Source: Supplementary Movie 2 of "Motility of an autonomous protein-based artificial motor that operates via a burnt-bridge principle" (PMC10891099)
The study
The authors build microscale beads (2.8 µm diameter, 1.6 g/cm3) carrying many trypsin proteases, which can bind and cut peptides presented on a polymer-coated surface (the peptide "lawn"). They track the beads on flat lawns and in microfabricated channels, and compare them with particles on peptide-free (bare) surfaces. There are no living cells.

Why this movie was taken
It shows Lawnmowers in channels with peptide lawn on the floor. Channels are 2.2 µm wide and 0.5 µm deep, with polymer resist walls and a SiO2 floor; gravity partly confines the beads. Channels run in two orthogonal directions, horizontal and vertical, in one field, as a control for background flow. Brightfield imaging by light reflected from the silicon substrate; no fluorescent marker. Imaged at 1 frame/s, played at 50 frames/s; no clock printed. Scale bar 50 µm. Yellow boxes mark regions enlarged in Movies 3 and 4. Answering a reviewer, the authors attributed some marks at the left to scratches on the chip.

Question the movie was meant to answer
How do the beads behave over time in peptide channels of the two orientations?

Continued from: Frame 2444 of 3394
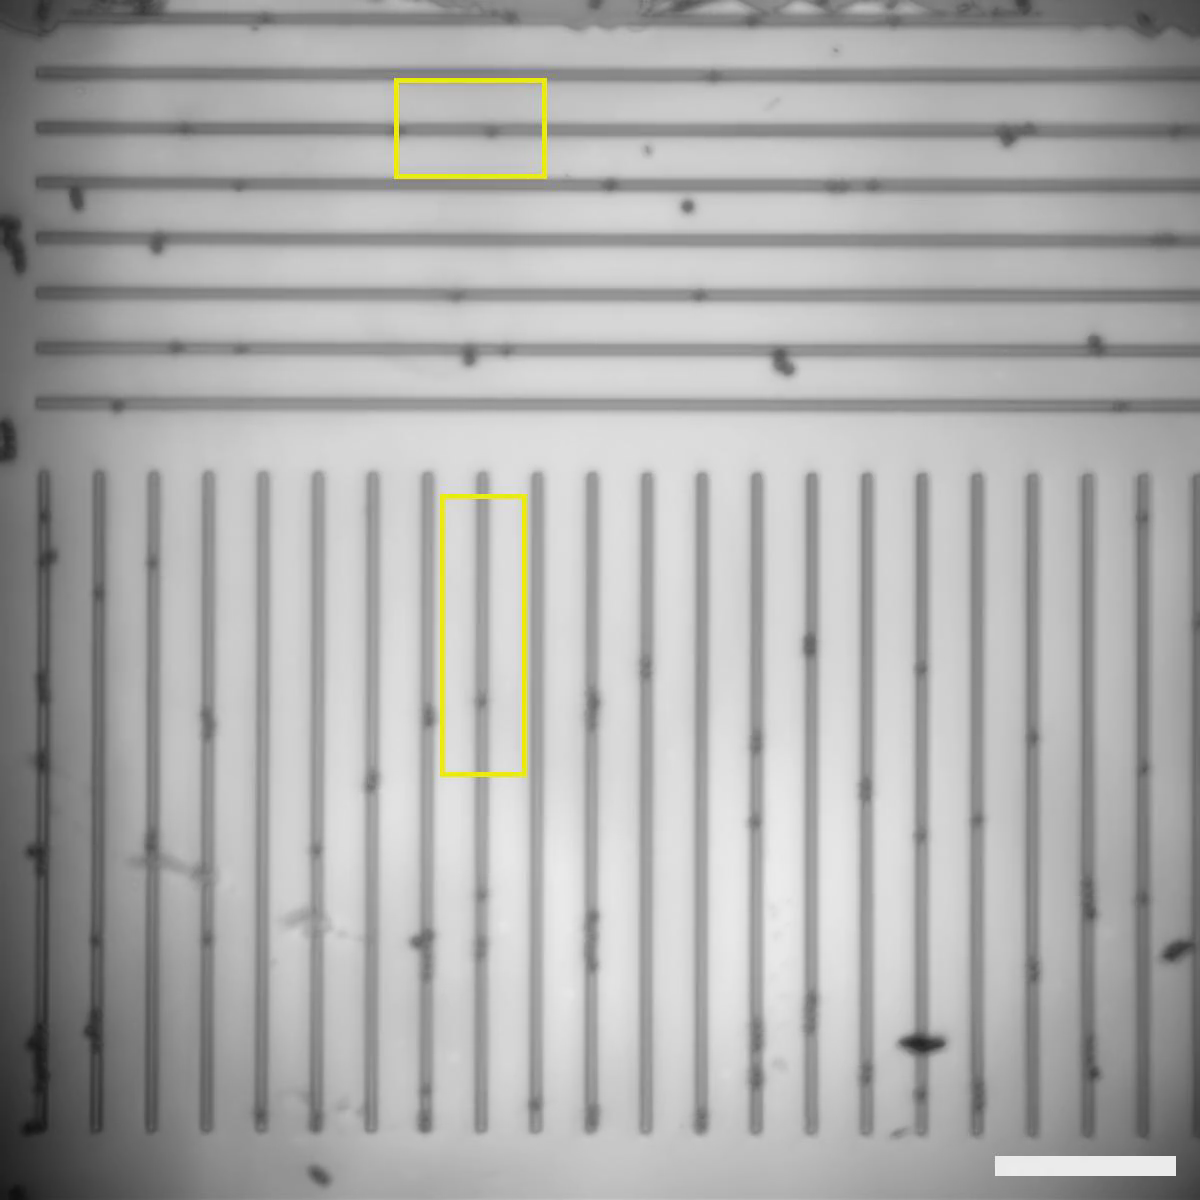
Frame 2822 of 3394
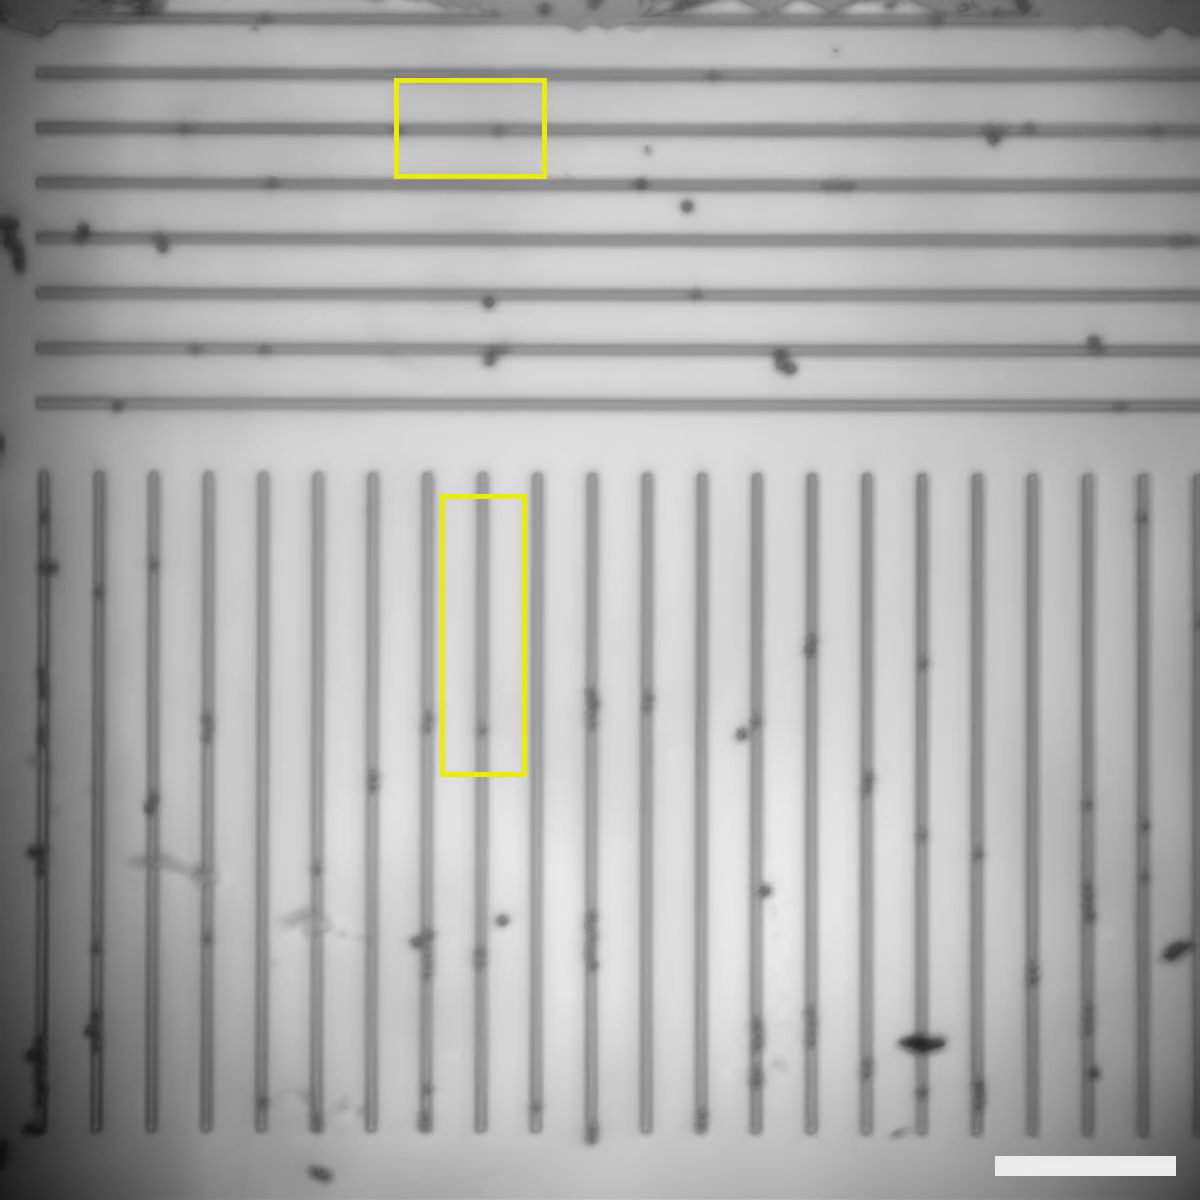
Long-arrested Lawnmowers resume moving, showing that their arrest was reversible. The boxed vertical bead stays fixed for about the first four minutes, completing roughly 12 min without motion, then wanders and descends about 8 µm onto new track. The leading bead in the boxed horizontal channel, locked for nearly 40 min, starts to jitter again about a minute before the end. Both then move like free beads. Cleavage or unbinding of a few last bonds explains such a switch simply; recovery from nonspecific sticking cannot be excluded. In the other direction, a right-hand vertical bead stops.

Escape and recapture continue. A right-hand vertical-channel bead climbs out, crosses peptide-free resist rightward and downward over about three minutes, and drops into the next channel; passive drift with diffusion is enough for that. A bead below the boxed one also reaches resist, as does the middle-channel bead freed earlier, after going about 9 µm right.

Directions remain mixed. Several horizontal beads go 5–9 µm right, but one goes about 8 µm left to join a pair, about what diffusion gives. In one far-right vertical channel a bead descends about 14 µm while its lower neighbour climbs about 5 µm toward it, so shared drift cannot explain both.

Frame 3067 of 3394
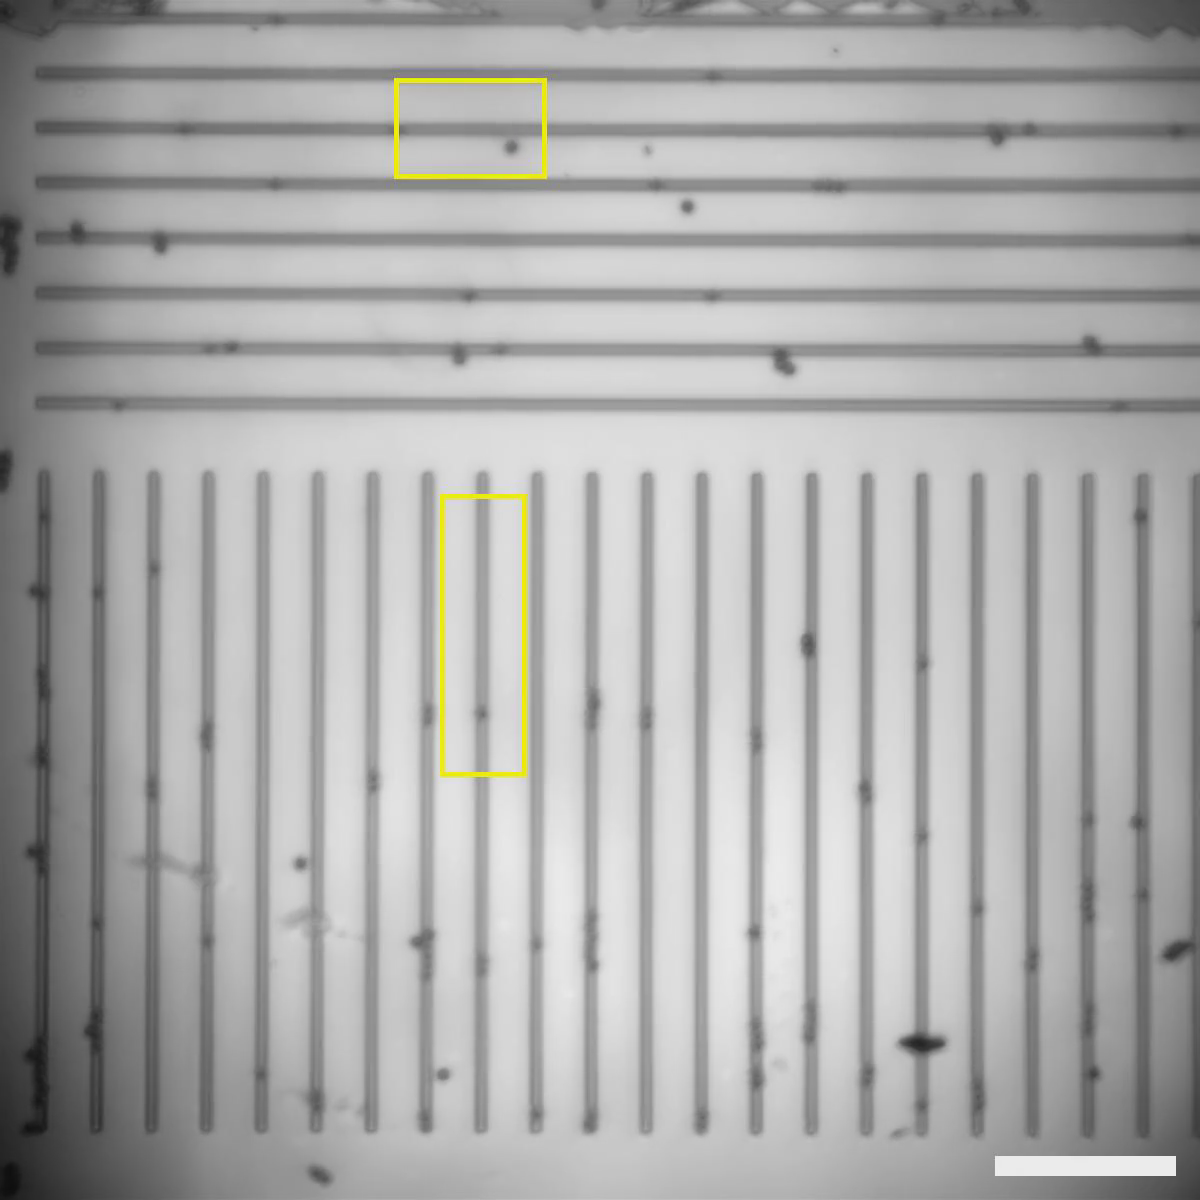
The shared push looks weak over these four minutes, and the Lawnmowers scatter in direction. In the second-lowest horizontal channel a single bead and a protruding cluster each end about 9 µm left, against roughly 6 µm expected from diffusion. This weakens my reading of clusters as consistent drift markers. Other horizontal beads go 4–6 µm right. Vertical channels are split: one right-hand bead descends about 15 µm, while two left-hand beads climb about 6–7 µm.

Release can lead to loss. The leading bead of the boxed horizontal channel, freed after nearly 40 min of arrest, jitters over a few micrometres for about three minutes, then climbs onto resist and lingers near its lip. Once few or no bonds hold it, thermal motion can lift it over the shallow wall.

The boxed vertical bead dips slightly, then climbs about 7 µm, most of it within 40 s, back over track from its latest descent. The repeated reversals favour loose tethering with diffusion over durable burnt-bridge bias.

Trapping still turns over. Three central resist beads drop into vertical channels early on, and the middle-horizontal escapee returns. Two vertical beads climb out, to opposite sides. Several neighbours barely move.

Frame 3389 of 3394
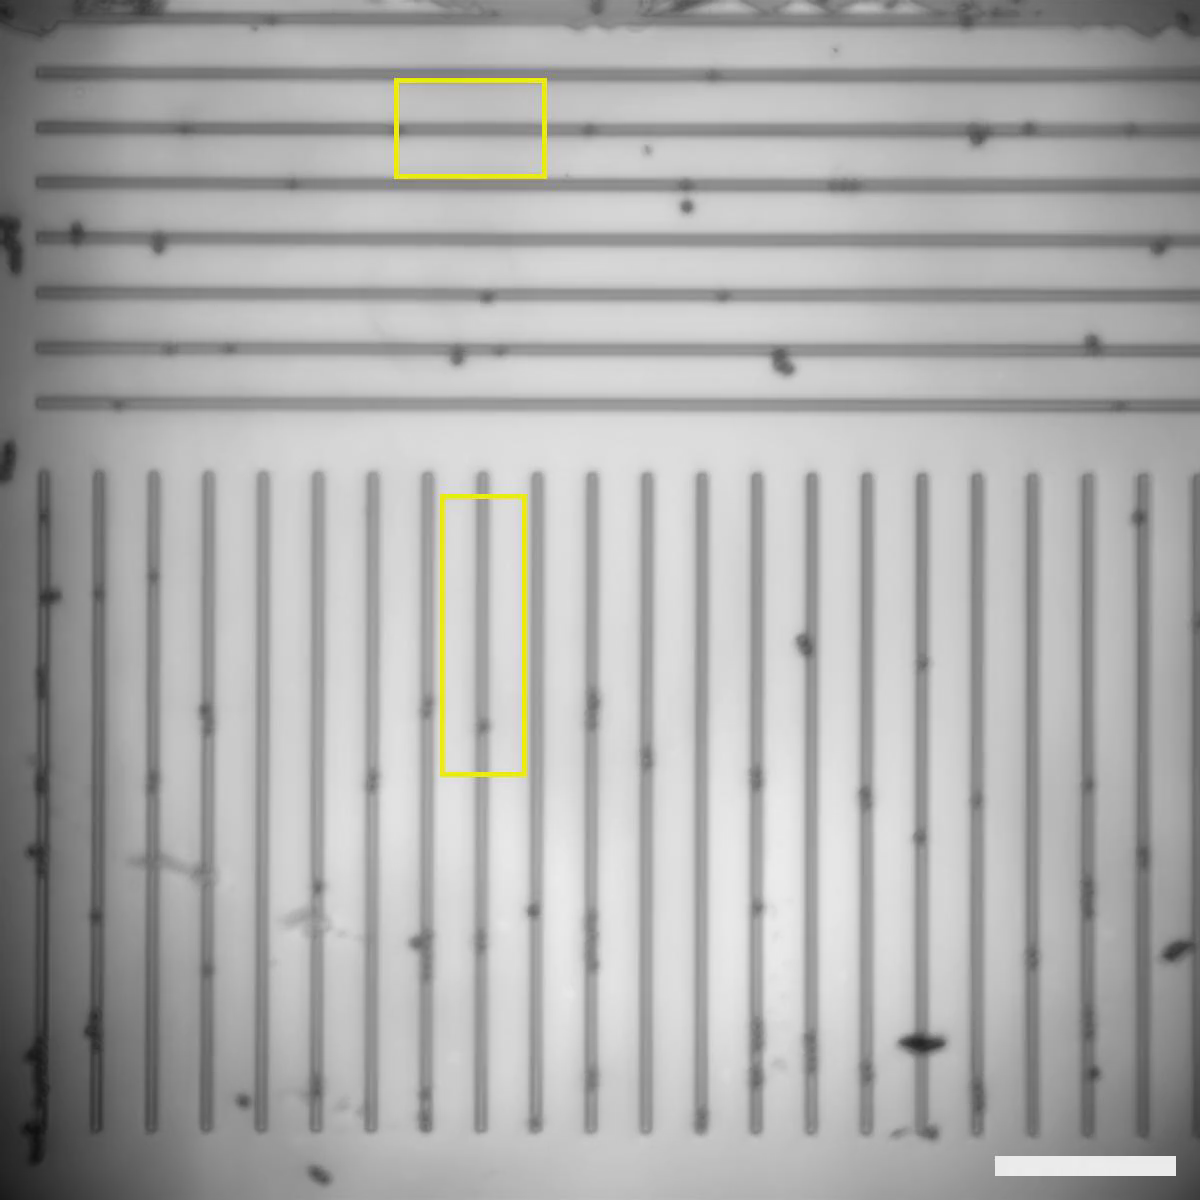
The Lawnmowers end with motion of both signs in both orientations and little shared push left. Most horizontal-channel beads that move shift right by 3–9 µm, but one goes about 11 µm left and another probably 13 µm, via the resist, against roughly 7 µm expected from diffusion. A protruding cluster advances about 12 µm toward a stationary bead, then returns, so even clusters do not track steady drift.

Vertical channels hold descents of 8–11 µm alongside climbs of 6–11 µm. One right-hand bead climbs about 28 µm, the largest net displacement of any interval, as one continuous path back over the stretch it had just descended. Downward drift cannot explain it, but retracing is the opposite of burnt-bridge avoidance, and a particle in the companion bare-channel movie travels 28 µm in the same time, so rectified stepping is not the stronger candidate.

The boxed vertical bead rises onto its lip, returns and ends about 2–3 µm lower, so its path is not continuously lawn-bound. The boxed-channel escapee drifts right and is recaptured roughly 20 µm along. A left-hand resist bead drops in while another climbs out. Several beads and clusters remain locked to the end. Overall, mobility mixes drift, diffusion and reversible arrest, and these frames cannot isolate a cleavage bias.

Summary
Each Lawnmower carries many trypsins that bind, cut and release floor peptide. Cleavage could bias thermal steps toward uncut lawn, while bonds also act as brakes. Shallow channels restrict travel to one axis, with gravity as a leaky trap.

Capture began within 10 s, and escape and recapture continued throughout the roughly 56 min. Confined beads switched between two states. Mobile beads diffused at about 0.08 µm²/s on top of a shared drift. Arrested beads held their place to within about 0.3 µm for minutes to most of the movie, about a fifth of tracked bead-time, and several more stopped as time went on. Some came free again: the leading bead in the boxed horizontal channel locked at 6.5 min, resumed at about 46 min and escaped at about 49 min, and the boxed vertical bead was fixed from about 32.5 to 45 min. The latter had run about 24 µm down (21–25 min), climbed back about 4 µm, and ended about 57 µm below its 6.5 min position. A cluster in the boxed horizontal channel advanced about 85 µm by 34 min, then only about 5 µm net.

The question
Largely answered for behaviour, not for cause. In both orientations beads follow the channel axis, alternating runs, reversals and prolonged complete arrest (frames 1, 393, 1037, 2017, 2822, 3389). The right-and-down bias is mostly passive: in the first 5 min confined beads drift about 40 nm/s along horizontal channels and 29 nm/s down vertical ones, mobile beads on resist, with no lawn expected, drift 39 and 29 nm/s, and both fade to about 5 nm/s or less after 33 min. Motion along both axes rules out flow along one axis as the whole cause, but not this diagonal push. Opposing runs (1128, 1485, 3389) lie within what diffusion gives, and retracing (1709, 3067) argues against strict burnt-bridge travel.

This movie has no bare channels, but the authors' bare-channel movie (Supplementary Movie 5) does. There mobile particles spread as far as here (7.2 against 6.5 µm in 224 s) and their longest runs are nearly as long, yet none of about 15 followed tracks, some 8 bead-hours, ever arrests. So the clearest signature of the peptide lawn is reversible arrest rather than faster travel. That movie has one orientation and its own drift, so cleavage's contribution to direction remains unisolated.

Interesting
1. Arrest may report trypsin–peptide binding. Beads freeze abruptly, often with open track ahead, and some later move freely, one after about 37 min and one after nearly 40 min (393, 2017, 2444, 2822). Models of polyvalent burnt-bridge motors also find stalling, when cutting is too slow or too fast (PMC9228586). The arrest is clear; its cause is not, since one resist bead also never moves. Add free trypsin or inhibitor, and compare uncleavable and bare floors.

2. Transport fades because drift fades and because more beads lock. Both are measurable here, and resist beads slow too, so peptide depletion or trypsin self-digestion is not needed for the fading drift. Track inert beads alongside, rotate the chip, and refresh enzyme or lawn.

3. Escape may report bond number. Beads repeatedly climb onto resist and re-enter channels, and the boxed horizontal bead left about three minutes after it came free, having stayed put for nearly 40 min while locked (2822, 3067). Exchange is clear, the link to bonds a guess. Measure escape rates against trypsin density, peptide density and channel depth.

